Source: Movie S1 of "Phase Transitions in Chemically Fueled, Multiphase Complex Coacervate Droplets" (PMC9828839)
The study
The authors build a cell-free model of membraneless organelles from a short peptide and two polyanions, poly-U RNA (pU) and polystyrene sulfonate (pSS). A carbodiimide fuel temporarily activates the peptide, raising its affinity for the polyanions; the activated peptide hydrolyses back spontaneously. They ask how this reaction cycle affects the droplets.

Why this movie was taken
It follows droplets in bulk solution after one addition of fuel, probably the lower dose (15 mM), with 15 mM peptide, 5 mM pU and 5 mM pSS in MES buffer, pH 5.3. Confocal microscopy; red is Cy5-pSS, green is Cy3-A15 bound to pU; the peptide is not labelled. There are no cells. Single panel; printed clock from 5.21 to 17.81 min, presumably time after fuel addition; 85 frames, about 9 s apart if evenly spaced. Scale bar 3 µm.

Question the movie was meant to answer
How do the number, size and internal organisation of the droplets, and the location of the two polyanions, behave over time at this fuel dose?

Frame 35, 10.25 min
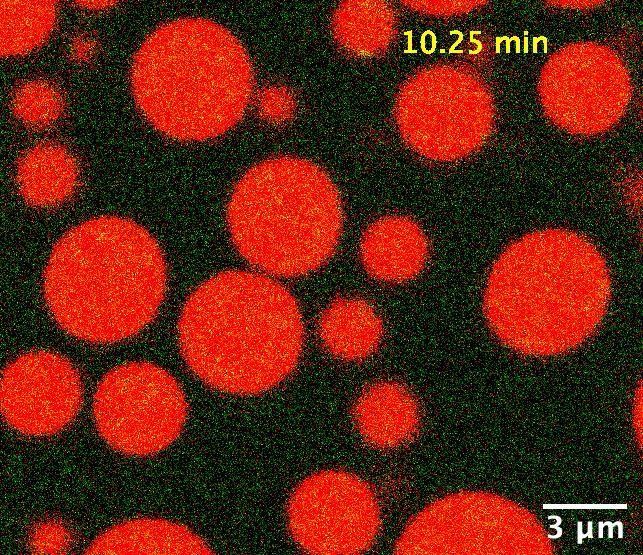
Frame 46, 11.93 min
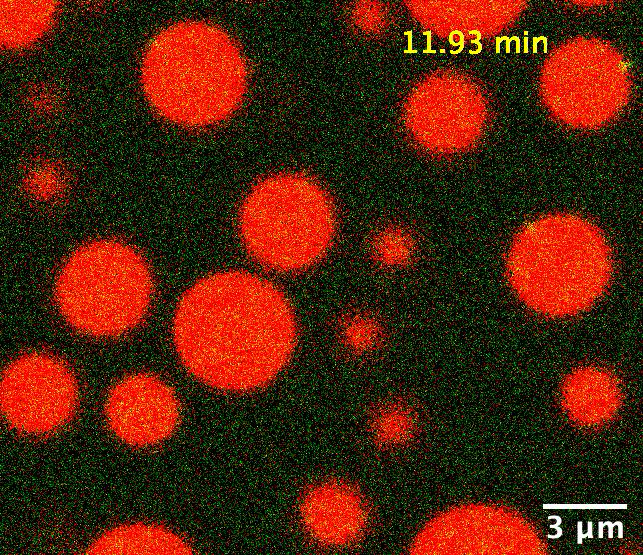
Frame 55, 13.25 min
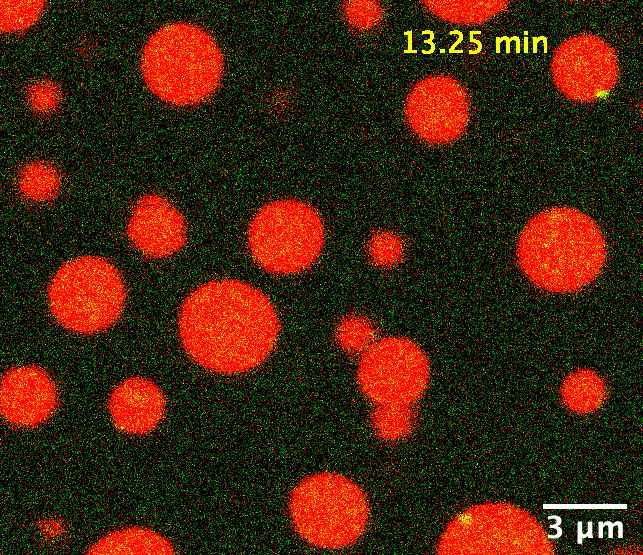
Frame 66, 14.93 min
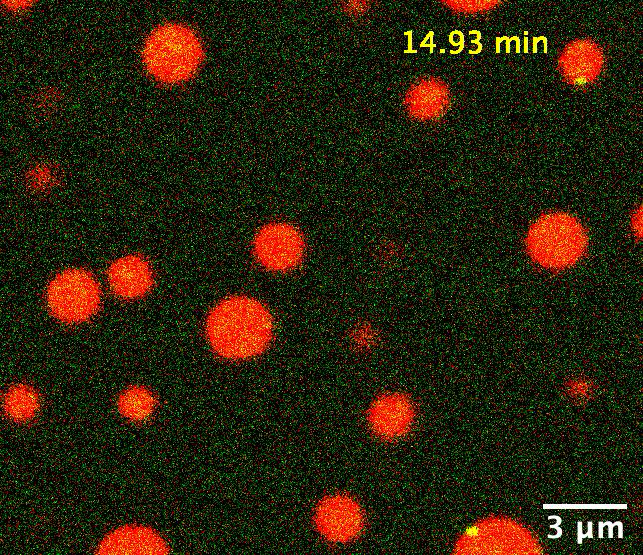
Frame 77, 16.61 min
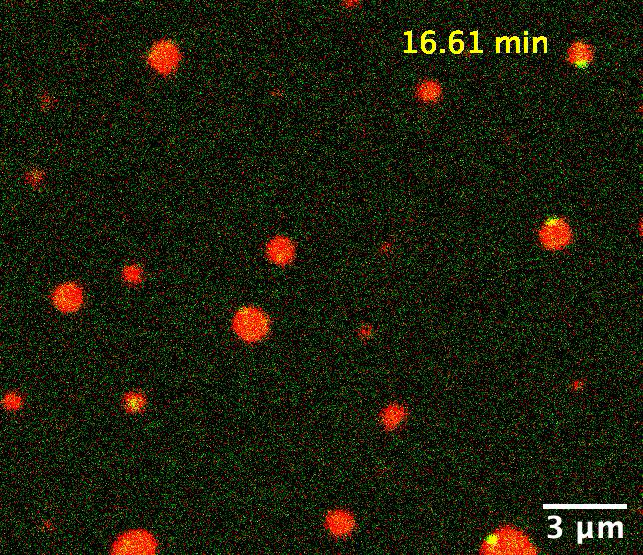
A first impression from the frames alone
Droplets of different sizes lose the same fraction of diameter while dissolving. Seen: eight droplets starting 2.7–4.5 µm wide keep 50–57% of their diameter from 11.93 to 14.93 min regardless of size, and small droplets survive for minutes beside large ones. Ostwald ripening should remove the smallest first, and surface-limited loss should remove an equal thickness from all. Established: related single-polyanion droplets shrink at a size-independent rate constant matching peptide hydrolysis [PMC9400878]. Inference: each droplet's volume may track the activated peptide left inside it. In two-polyanion droplets the fractional rate is not constant: it seems to peak near 15.5 min and ease after 16 min. That would need composition-dependent stability, unless it is a focus effect.

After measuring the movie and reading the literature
Large and small droplets shrink by similar fractions
As the fuel runs out, eight well-focused droplets of 2 to 3.5 micrometres shrank by nearly the same fraction over 73 seconds, a rule the same laboratory had already published for this peptide with one polymer; several smaller droplets, and those in two companion movies, shrank by a larger fraction, only part of which focus can be blamed for.

Droplets of peptide and polystyrene sulfonate (pSS) shrink here because the activated peptide that holds them together hydrolyses. The reader proposed that every droplet loses the same fraction of its diameter, as expected if loss happens throughout the volume instead of at the surface. The deciding test, true volumes from z-stacks, cannot be run on a single plane, and several measurements go against a strict version of the claim.

In the reader's window (11.93-14.93 min), seven of eight droplets keep 0.49-0.57 of their diameter but the smallest, 2.1 µm, keeps 0.31; with it, equal-thickness loss fits better. That window starts out of focus and three of eight tracks jump upwards, at least one by fusion. In the steadiest window, 13.10-14.32 min, eight of eight droplets of 2.03-3.54 µm keep 0.749-0.779, slope 1.05, and proportional loss fits three times better than equal thickness. Planted equal-thickness loss gave a slope of 1.40, and the smallest of the eight is as sharp as the largest. This was the tightest of eleven windows. With all twelve droplets, ratios spread over 0.64-0.79, and one 1.6 µm droplet that began sharp kept only 0.64. Two other windows favour equal thickness when every droplet is kept.

The companion movies do not repeat it cleanly. In s010, probably the pSS-only control, the slope is 1.13 at first and 1.33-1.34 later, small droplets losing more. They are also blurrier, and slicing droplets above their equators can give 1.15-1.33 under proportional loss. In s008 one small droplet shrinks much faster than one large one. A mild true size dependence therefore remains open.

The mechanism is untested here. Near size-independent loss speaks against ripening and pure surface loss for droplets above 2 µm, but does not show that volume equals the activated peptide left inside: bulk peptide falls about 0.2 per minute by my reading of Fig S5, droplet volume 0.5-1.3 per minute. Volume tracking the excess over a saturation threshold is an inference. The fractional rate rises towards 15-16 min even between sharp frames, and rises in s010 too. Its later easing rests on droplets about 1 µm wide.

The source paper says only that these droplets grew by fusion and dissolved after 20 minutes; Fig 2, Fig 3 and Figs S5-S6 plot no droplet sizes. The rule is already published by the same laboratory for the same peptide with pSS alone, using z-stacks (PMC9400878). What is left as new is small: a similar rule for eight droplets with pU around them.

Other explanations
Intermediate law, mild size dependence (slope about 1.1-1.3; deactivation plus some release resistance), about 25%: for, s010, droplet 16 and the all-droplet windows; against, the clean-window slope of 1.05, and blur rises as size falls in s010 (r = -0.5 to -0.67) while sectioning alone can give 1.15-1.33 (simulated with main-movie settings, not s010's).
Pure surface-limited (equal-thickness) loss, about 7% for droplets above 2 µm: against, clean window 0.092 vs 0.028 µm and 13.10-16.15 min 0.253 vs 0.055; for, three all-droplet windows of the main movie and s010 at 10.76-11.56 min (0.111 vs 0.216 µm).
Diffusion-limited D² loss or Ostwald ripening, about 3%: D² fits worse in every window, and no droplet was found growing except in jumps or with refocusing.
Focus or sectioning as the whole explanation: about 5% for the proportionality; about 40% for the small-droplet deviations, less for droplet 16; about 50% for the late easing.
Fusion top-up: 3 of 8 tracks in the claimed window jump, raising their ratios; none detected in the clean window.
Composition-dependent stability for the late easing (reader's idea), about 15%: not tested.

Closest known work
PMC9400878 (opened), same laboratory and peptide, pSS only, microfluidic z-stacks: exponential volume decay, 'the shrinkage rate constant is independent of their volume and is equal to the hydrolysis rate constant of the activated species', no major Ostwald ripening; its single-droplet decay plot compares the last three droplets. Same: peptide, pSS, buffer, size-independence. Different here: pU present but mostly outside the droplets, single-plane diameters, non-constant fractional rate. Left as new: only that a similar rule holds for 8 pSS droplets with pU around them. PMC9828839 (opened): source. Not opened, search abstracts only: PMC8217494, PMC7560875, PMC11865504.

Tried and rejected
The reader's 11.93-14.93 min window as the test: blurred start, 3 of 8 tracks jump. Simulated kinetics from listed constants: do not reproduce the published curve. FWHM of small droplets in averaged frames: too coarse. s008 thresholding: two usable droplets, label overlap. s010 from frame 3: no tracks, replaced by frames 12-28. Red intensity as concentration: saturated. Searches for a dissolution theory gave nothing closer. Not possible: z-stack volumes, peptide signal, opening s001-s005.

